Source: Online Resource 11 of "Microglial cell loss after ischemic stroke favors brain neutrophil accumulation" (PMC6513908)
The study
The authors study how microglia and neutrophils interact after ischemic stroke, using mice with permanent middle cerebral artery occlusion, post-mortem human brain tissue, and cultures of microglia with added neutrophils.

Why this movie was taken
It extends the mouse culture experiments to human cells. Microglia were cultured from the ischemic brain tissue of one patient who died 5 days after stroke, kept about 7 days in culture, and reseeded; neutrophils were then added. The caption calls the neutrophils human, and the results say they came from a control donor's blood. They were stained beforehand with CellTracker Green CMFDA (green). The microglia carry no fluorescent label and are seen in transmitted light (grey; called phase contrast in the caption, bright field in the methods). Single panel, live confocal imaging, 63x objective, 37 °C. The caption gives 12 h, one image per minute, 720 frames; this file has 226 frames, so the time per frame is unsure. No clock or scale bar is visible in the first and last frames.

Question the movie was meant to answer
How do human microglia and neutrophils behave towards each other over time when they share a dish?

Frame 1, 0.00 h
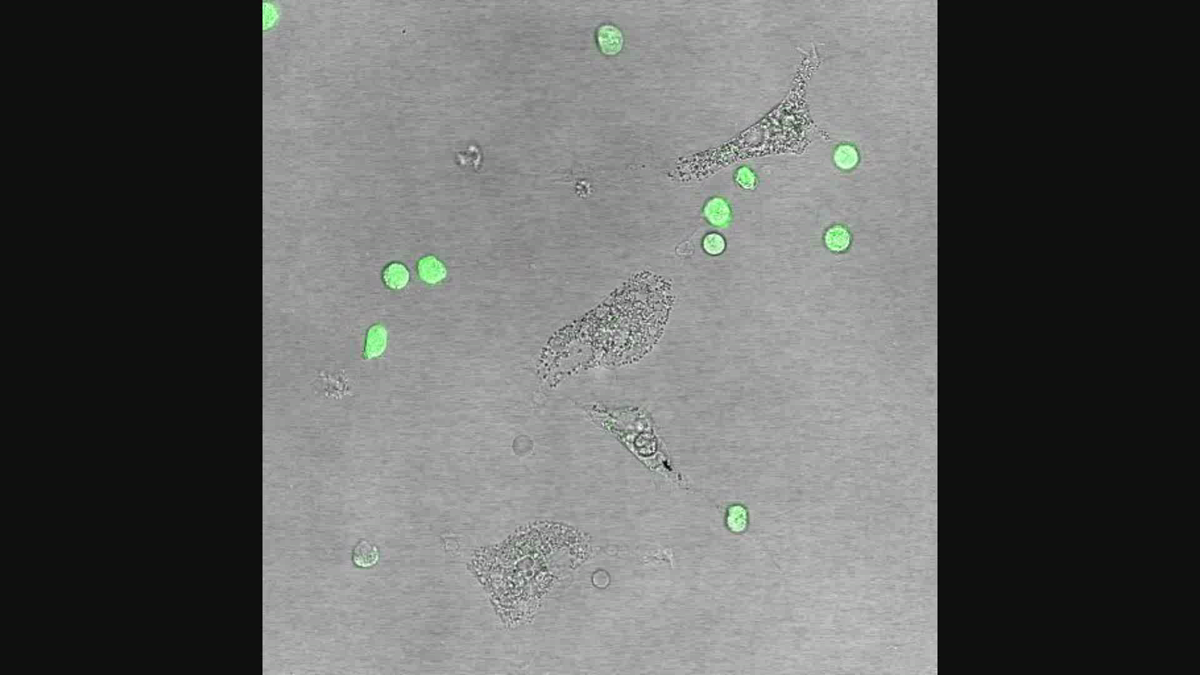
Two human innate immune cells share this dish: microglia from a stroke patient's ischemic brain and neutrophils from a control donor's blood. Microglia are the brain's resident phagocytes, which probe their surroundings with processes and engulf dying cells and debris. Neutrophils are short-lived blood cells that crawl by pushing out an actin-rich front, and in tissue they can release proteases, oxidants and DNA traps. The experiment asks whether microglia seek out, capture and engulf neutrophils, or whether the neutrophils ignore or evade them. CellTracker is trapped in the neutrophil cytoplasm, so its signal can follow a neutrophil into a microglial cell, though leakage or digestion would dim it.

At the start most cells are still separate. Four microglia lie spread and granule-filled, some drawn out into processes, as expected of adherent phagocytes. The spindle-shaped one already reaches the nearest neutrophil with a thin, beaded thread, and fine strands lie beyond that neutrophil, so this pair is probably in contact before any body meets body. About a dozen neutrophils sit between the microglia, mostly rounded; one is tapered, suggesting it has begun to polarise. One lies close to the uppermost microglia, but no labelled cell is clearly inside one. The spindle-shaped microglia holds a round, unlabelled body, possibly its nucleus, a vacuole or an earlier meal. Faint specks in the microglia could be autofluorescent lipofuscin, common in aged human cells, or dye already taken up. One weakly labelled neutrophil may be leaky or poorly loaded.

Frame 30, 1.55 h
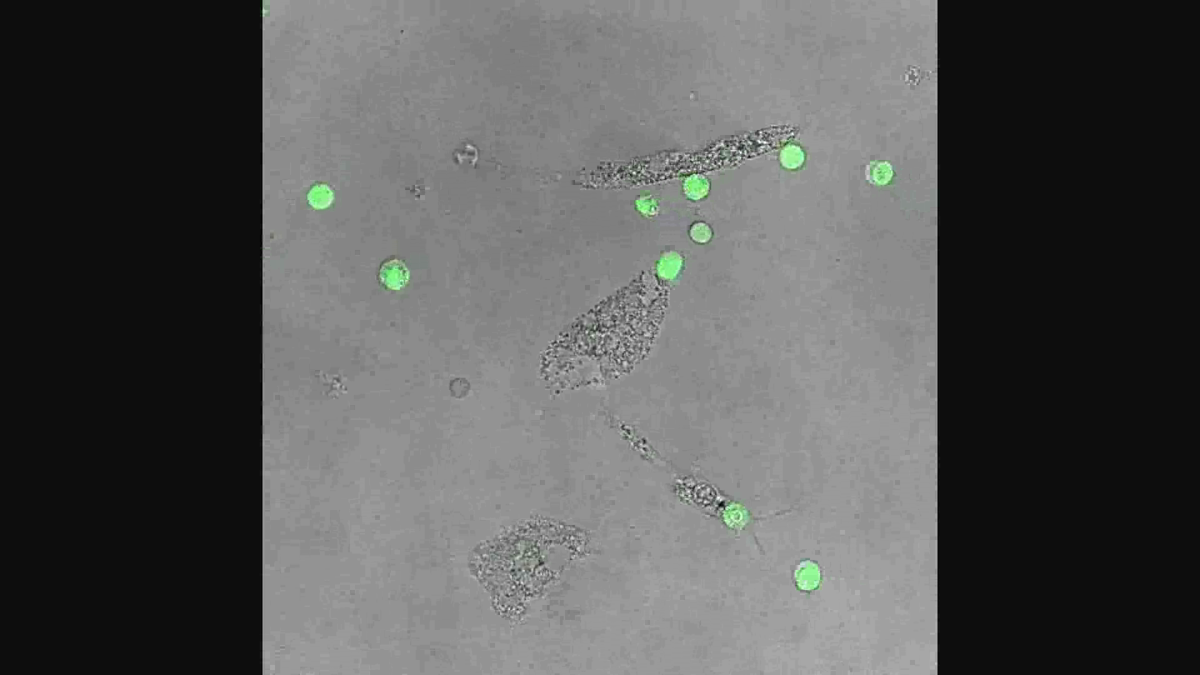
The microglia are now making contact with neutrophils, and in the clearest case the microglia does the travelling. The spindle-shaped cell moves its body about three neutrophil diameters along the fine thread that already joined it to a nearly stationary neutrophil, leaving a thinned rear, and its body reaches the neutrophil by about 1.4 h. The fine strands beyond the neutrophil were there from the start, so the microglia seems to follow a process laid down earlier rather than extend a new one. This looks like actin-driven migration along an existing contact, perhaps helped by a chemical cue, which the movie does not test. Its round body moves with it, so a nucleus is as plausible as a vacuole or meal.

Elsewhere neutrophils do more of the moving: one reaches the tapered tip of the central microglia by about 1 h and stays, probably adhering, while others gather along the uppermost cell, which has retracted its upper process and elongated. Neutrophils farther away roam independently, and some leave. From about 1.3 h the contacting neutrophil's dye looks ring-like although it has lost none of its total label, suggesting early engulfment or an internal change; uptake is not established.

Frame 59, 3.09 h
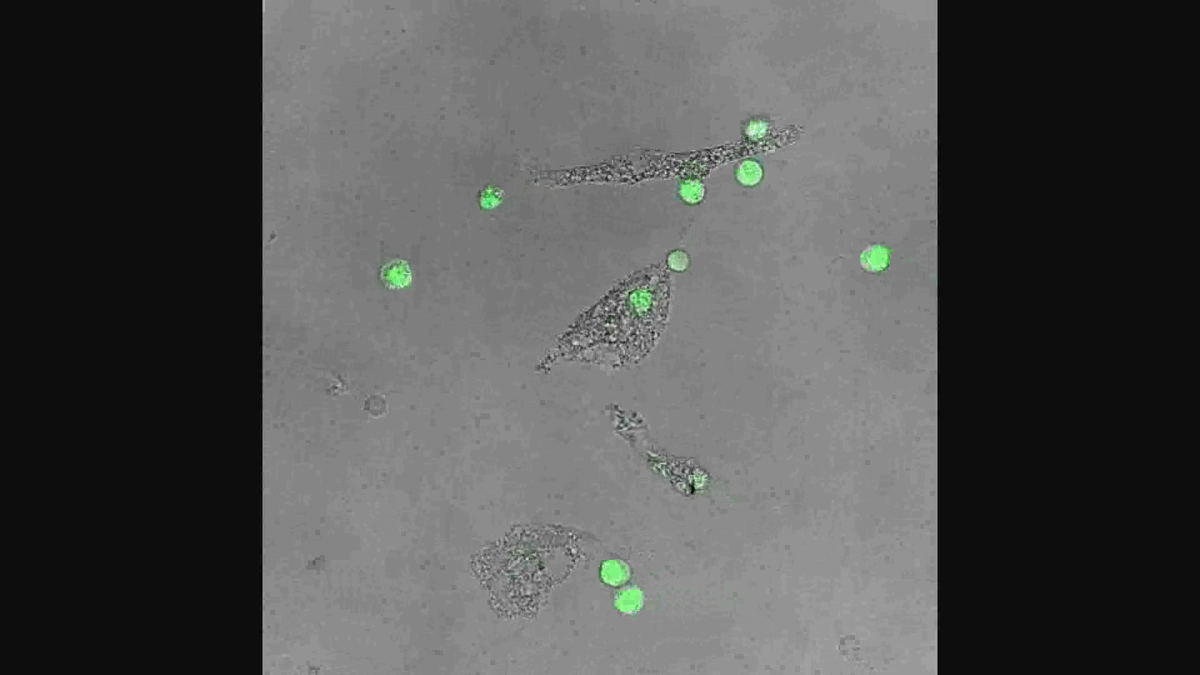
Microglia now appear to be engulfing neutrophils. The central microglia takes in the neutrophil held at its tip: the neutrophil crosses the cell margin by 1.81 h and lies well within the outline by 2.08 h. It stays there, and between 2.08 and 3.09 h its CellTracker signal falls by about 40% and turns grainy, which fits a phagosome that is condensing or digesting its contents. A neutrophil lying above or below is less likely, though not excluded in this view. A second, weakly labelled neutrophil reaches the same tip by 3.09 h.

The spindle-shaped microglia strengthens the earlier hint of uptake. Its ring-like neutrophil shrinks and loses about two thirds of its label within about 20 minutes, from 1.7 to 2.0 h, as it merges into the cell's end. So fast a loss fits a neutrophil whose membrane gives way as it is engulfed better than slow digestion. The microglia withdraws its fine processes and from about 2.7 h pulls back, probably carrying its cargo.

Contact does not guarantee capture. One neutrophil crosses the uppermost microglia's tip, dims, then reappears bright on the far side, while another leaves. Two rounded neutrophils converge beside the lowest microglia without being engulfed; crawling or drift could have brought them there.

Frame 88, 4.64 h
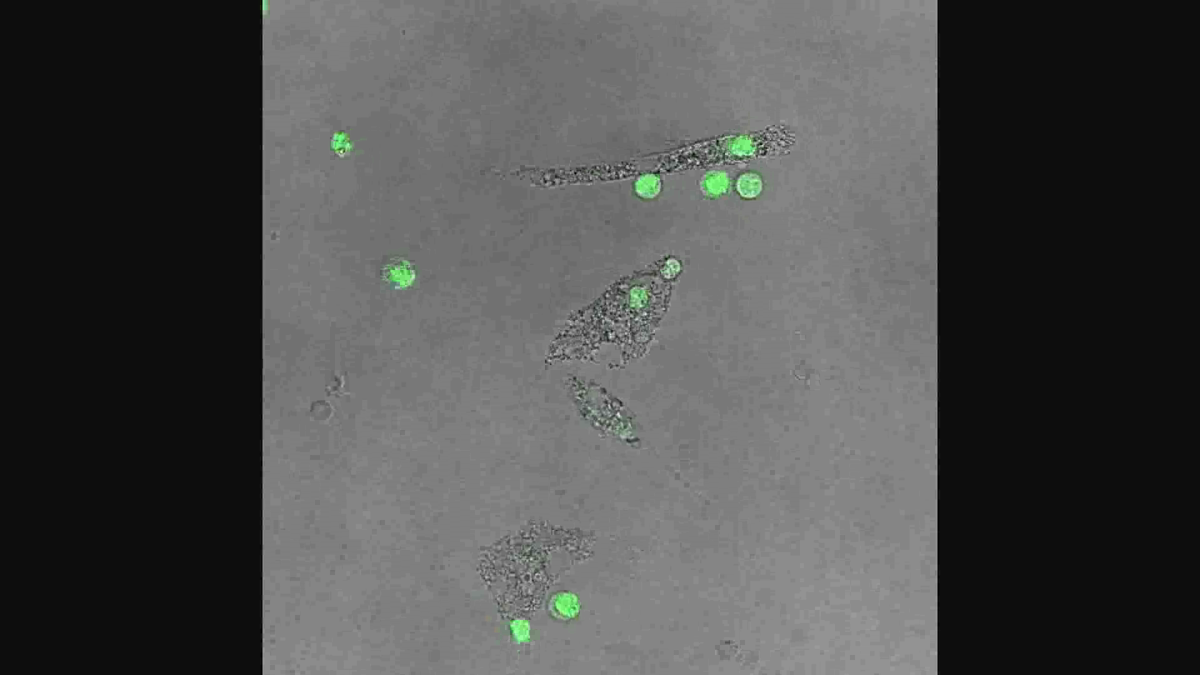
The central microglia is now taking hold of a second neutrophil. The weakly labelled cell at its tip comes free by 3.36 h, so that first contact was loose; the microglia sharpens its tip toward it, touches it again with a small knob by about 4.2 h, and draws it in against the margin by 4.64 h, when it looks smaller and patchy. Part of it still projects from the tip, so enclosure is not complete. The first neutrophil is still inside and has lost roughly a further 40% of its label, while a neutrophil lying free and untouched has lost less than a tenth, so early breakdown or leakage inside the microglia is plausible.

The spindle-shaped microglia has shortened and moved toward the central cell. Its CellTracker signal is now faint and spread through one end, consistent with a phagosome breaking up. Its pale oval looks increasingly like a nucleus.

The uppermost microglia shows that overlap is not uptake. One neutrophil enters its outline, dims, brightens, then emerges intact, probably having crawled over or under it and left focus. Another overlaps its tip at 4.64 h, so its fate is open. A distant neutrophil joins this group, perhaps by chemotaxis, while another wanders away. The pair beside the lowest microglia skirts its margin uneaten.

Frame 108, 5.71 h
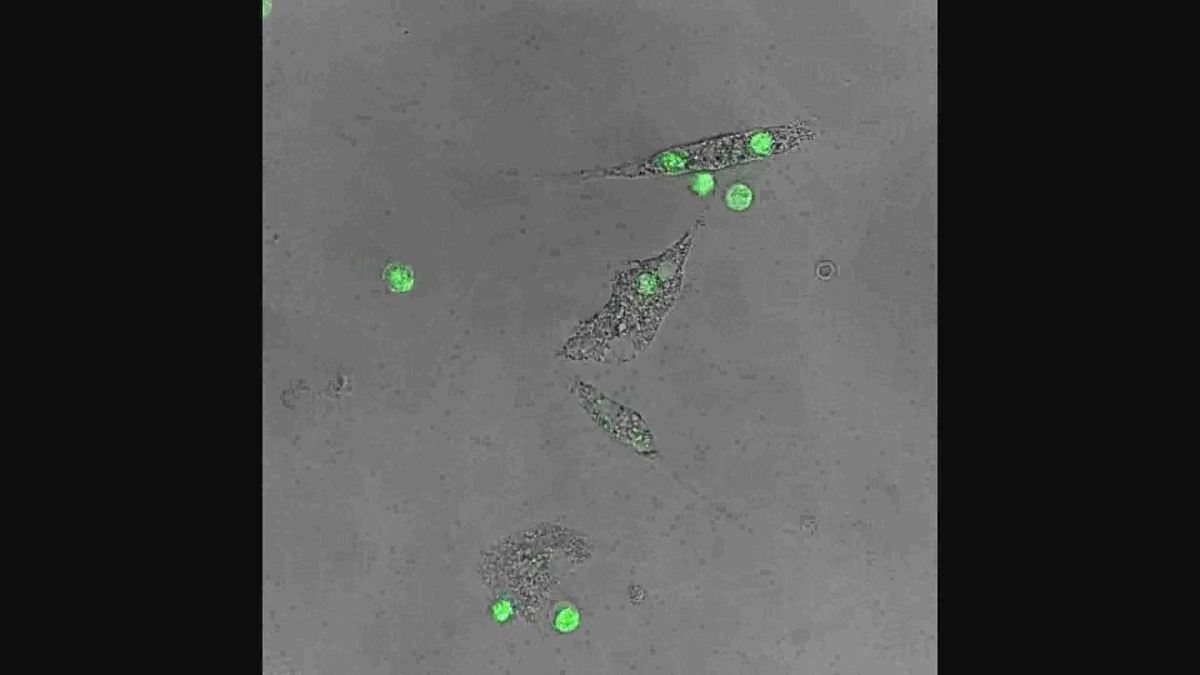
The microglia are now internalising neutrophils faster than they visibly clear them. The central microglia closes over its second neutrophil by about 4.75 h and carries it beside the first by 5.01 h. Within those minutes it changes from patchy to a smooth, pale disc with little label. It was poorly labelled from the start, so a leaky or dying cell losing its remaining dye on engulfment is more plausible than digestion at that speed; the first meal stays grainy and now holds its label. After uptake this microglia blunts its tip, then from about 5.5 h pushes out a new pointed process whose fine end comes right up to a bright neutrophil below the uppermost cell at about 5.6 h, so two meals have not stopped its probing.

The uppermost microglia now probably holds two neutrophils. One stays within its outline throughout, travelling with it; another crosses its margin around 5.07–5.23 h and becomes patchy. Given the earlier pass-through, uptake remains provisional. The cell also shortens its long trailing process.

The spindle-shaped microglia, with its faint label still concentrated at one end, re-extends a fine process. Beside the lowest microglia, both neutrophils remain uneaten, while a distant one leaves the field.

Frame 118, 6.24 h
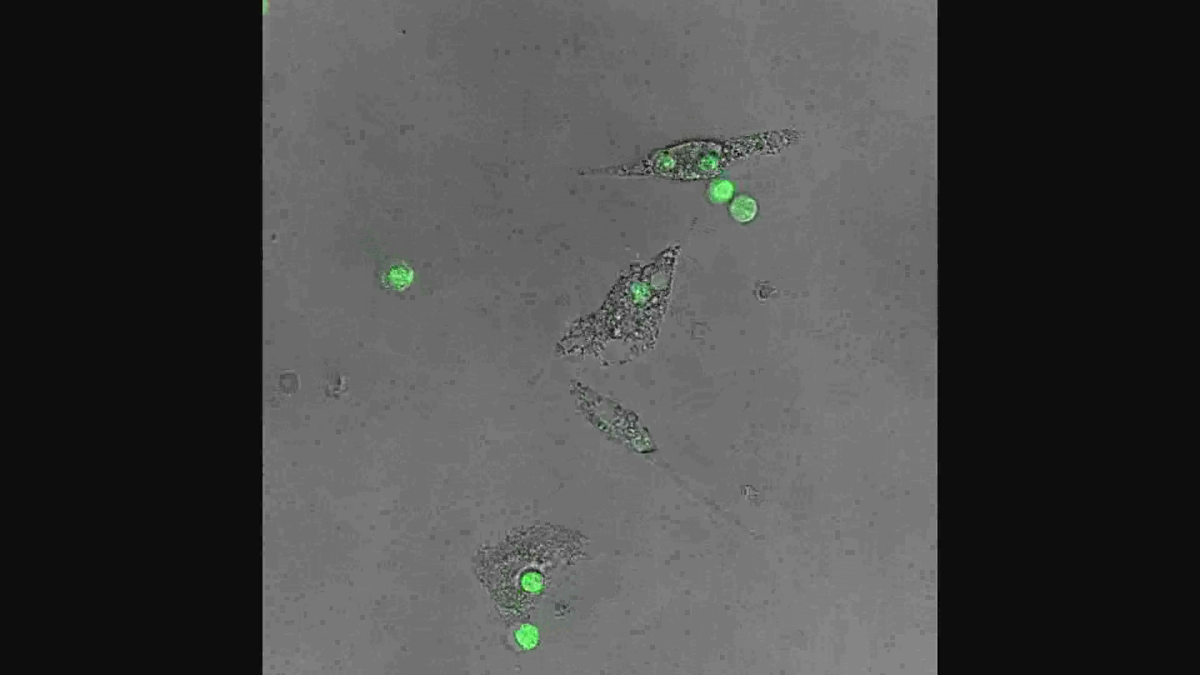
The uppermost microglia now gives stronger evidence that it has internalised two neutrophils. Between 5.81 and 5.97 h the farther one moves along the cell toward the other, and by 6.24 h both lie in a swollen, smooth-edged cell body, smaller, dimmer and grainier. This fits phagosomes being drawn inward, probably by microtubule motors, and beginning to condense or degrade their contents, though part of the dimming could be a focus change. Two bright neutrophils remain outside, one against its margin and the other now touching that neighbour.

The lowest microglia may be starting a first capture: one of its long-uneaten pair dims and turns refractile at 5.81–5.97 h, then reappears bright within the cell outline and moves deeper, with a clear rim around it. A phagocytic cup or new phagosome is plausible, but an intact neutrophil climbing over the cell would look similar.

The central microglia withdraws its probing tip from the outside pair, leaving only a fine strand pointing at them, so that contact led to no capture. Its first neutrophil remains grainy and labelled, and its second persists beside it as a smooth, pale disc with a trace of label, so both meals are being retained.

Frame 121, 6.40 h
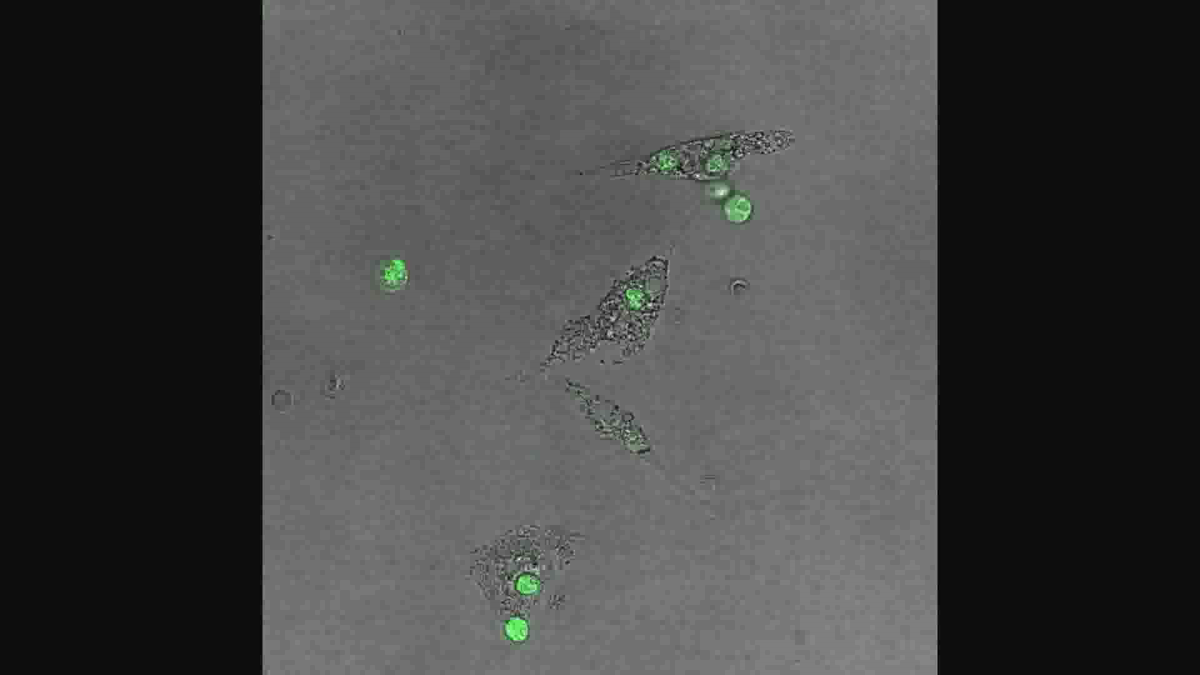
The uppermost microglia may be starting to capture a third neutrophil. The neutrophil against its margin stays bright and mobile until 6.35 h, then by 6.40 h is a pale, flattened, refractile body at the same edge. Its neighbour stays sharp, so the whole field has not lost focus; this one cell has probably been lifted or tilted, either by a phagocytic cup or by its own climbing. The lowest microglia's neutrophil dimmed similarly before appearing inside the outline, but so did the neutrophil that later emerged intact, so its fate is open. The two neutrophils already inside stay grainy and labelled as the swollen cell body slims.

In the lowest microglia, the neutrophil keeps its position, rim and full brightness, favouring retention but showing no digestion yet. Its partner moves closer to the margin.

The central microglia seems to be repolarising: it draws back its upper tip and stretches its opposite end toward the spindle-shaped cell, carrying its grainy cargo.

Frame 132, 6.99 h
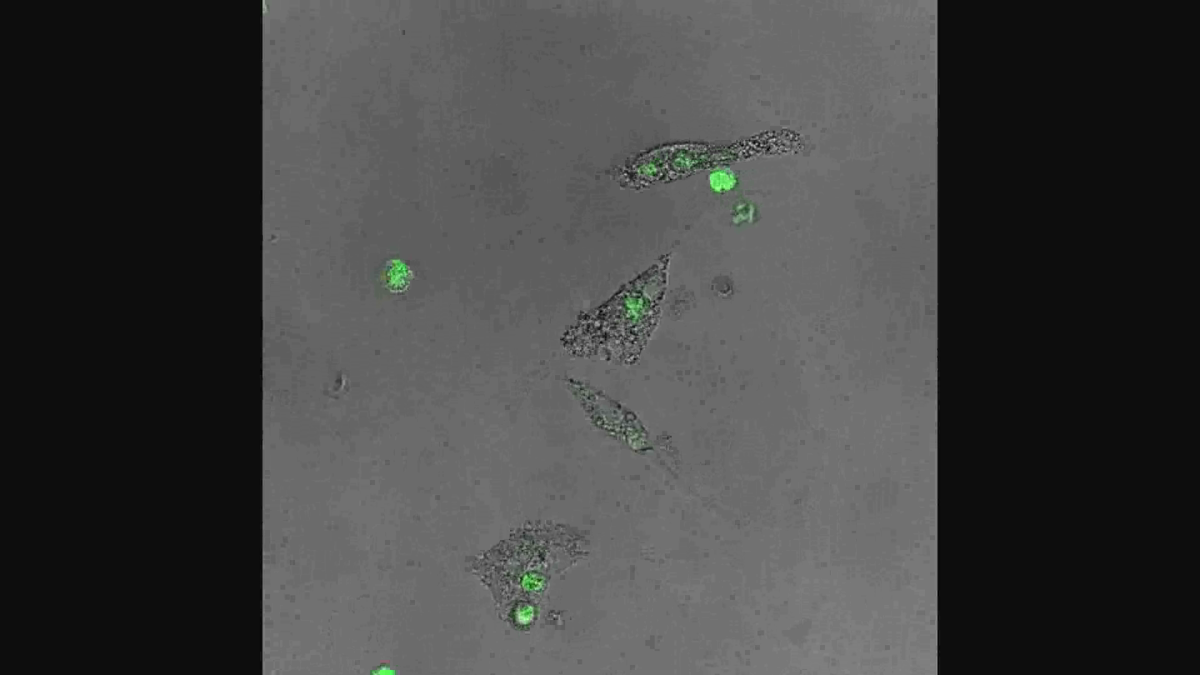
The lowest microglia now seems to be capturing its second neutrophil, while the uppermost one has not completed the third capture I suggested. The lowest cell's remaining neutrophil shifts inward until, by 6.99 h, it sits at the margin with a dark rim, consistent with a phagocytic cup; climbing onto the cell would look similar. The first stays in place inside and loses about a third of its label while turning patchy, whereas a free, untouched neutrophil hardly changes. That favours a cell now being processed in a phagosome over an intact one resting on top.

The neutrophil beside the uppermost microglia reappears bright and round by 6.61 h and remains outside, so its pallor was probably temporary lifting out of focus. Its neighbour abruptly becomes small and patchy by 6.72 h and stays so, suggesting dye loss or death without engulfment, though a focus change is possible. The microglia retracts its long process and draws both internal neutrophils toward that end; their smaller, dimmer, scattered signal fits progressing phagosome breakdown.

The central microglia's repolarisation did not hold: it withdraws the lower process and sharpens its upper tip again. The pale disc that is its second meal still lies beside the brighter first one.

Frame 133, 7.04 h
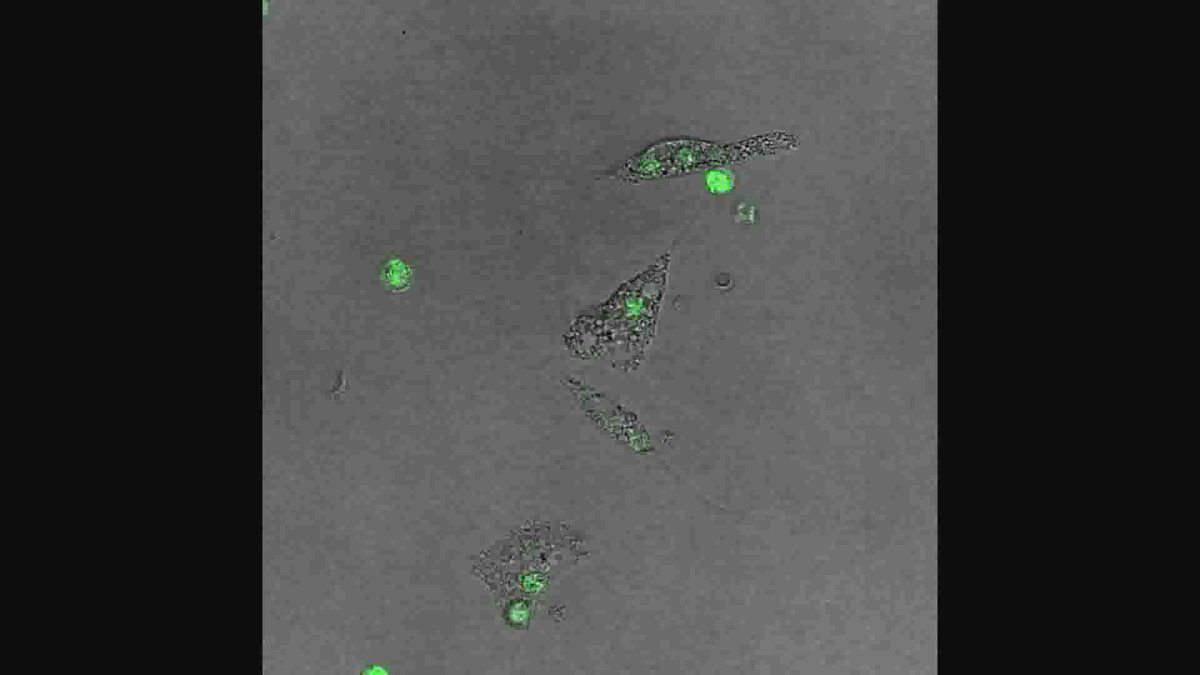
Little changes over these few minutes, so the captures begun earlier are being held rather than completed. At the lowest microglia, the second neutrophil still sits at the margin with its dark rim and keeps its label. It has not moved deeper, which leaves a stalled or slowly closing phagocytic cup and a neutrophil perched on the cell equally open. The first neutrophil stays inside, patchy and clearly dimmer than when it entered, as expected of cargo being processed.

The uppermost microglia keeps both grainy neutrophils in its cell body and pushes out a short, fine tip at the end nearest them, probably renewed actin-driven probing. The bright neutrophil at its flank remains outside and intact. The patchy neighbour is paler still and now shows only a few pieces of label, which modestly favours dye loss or death over a passing focus change, although no microglia has enclosed it.

The central microglia keeps its sharpened upper tip and both meals, the first compact and labelled, the second a pale disc, with no visible step in clearance.

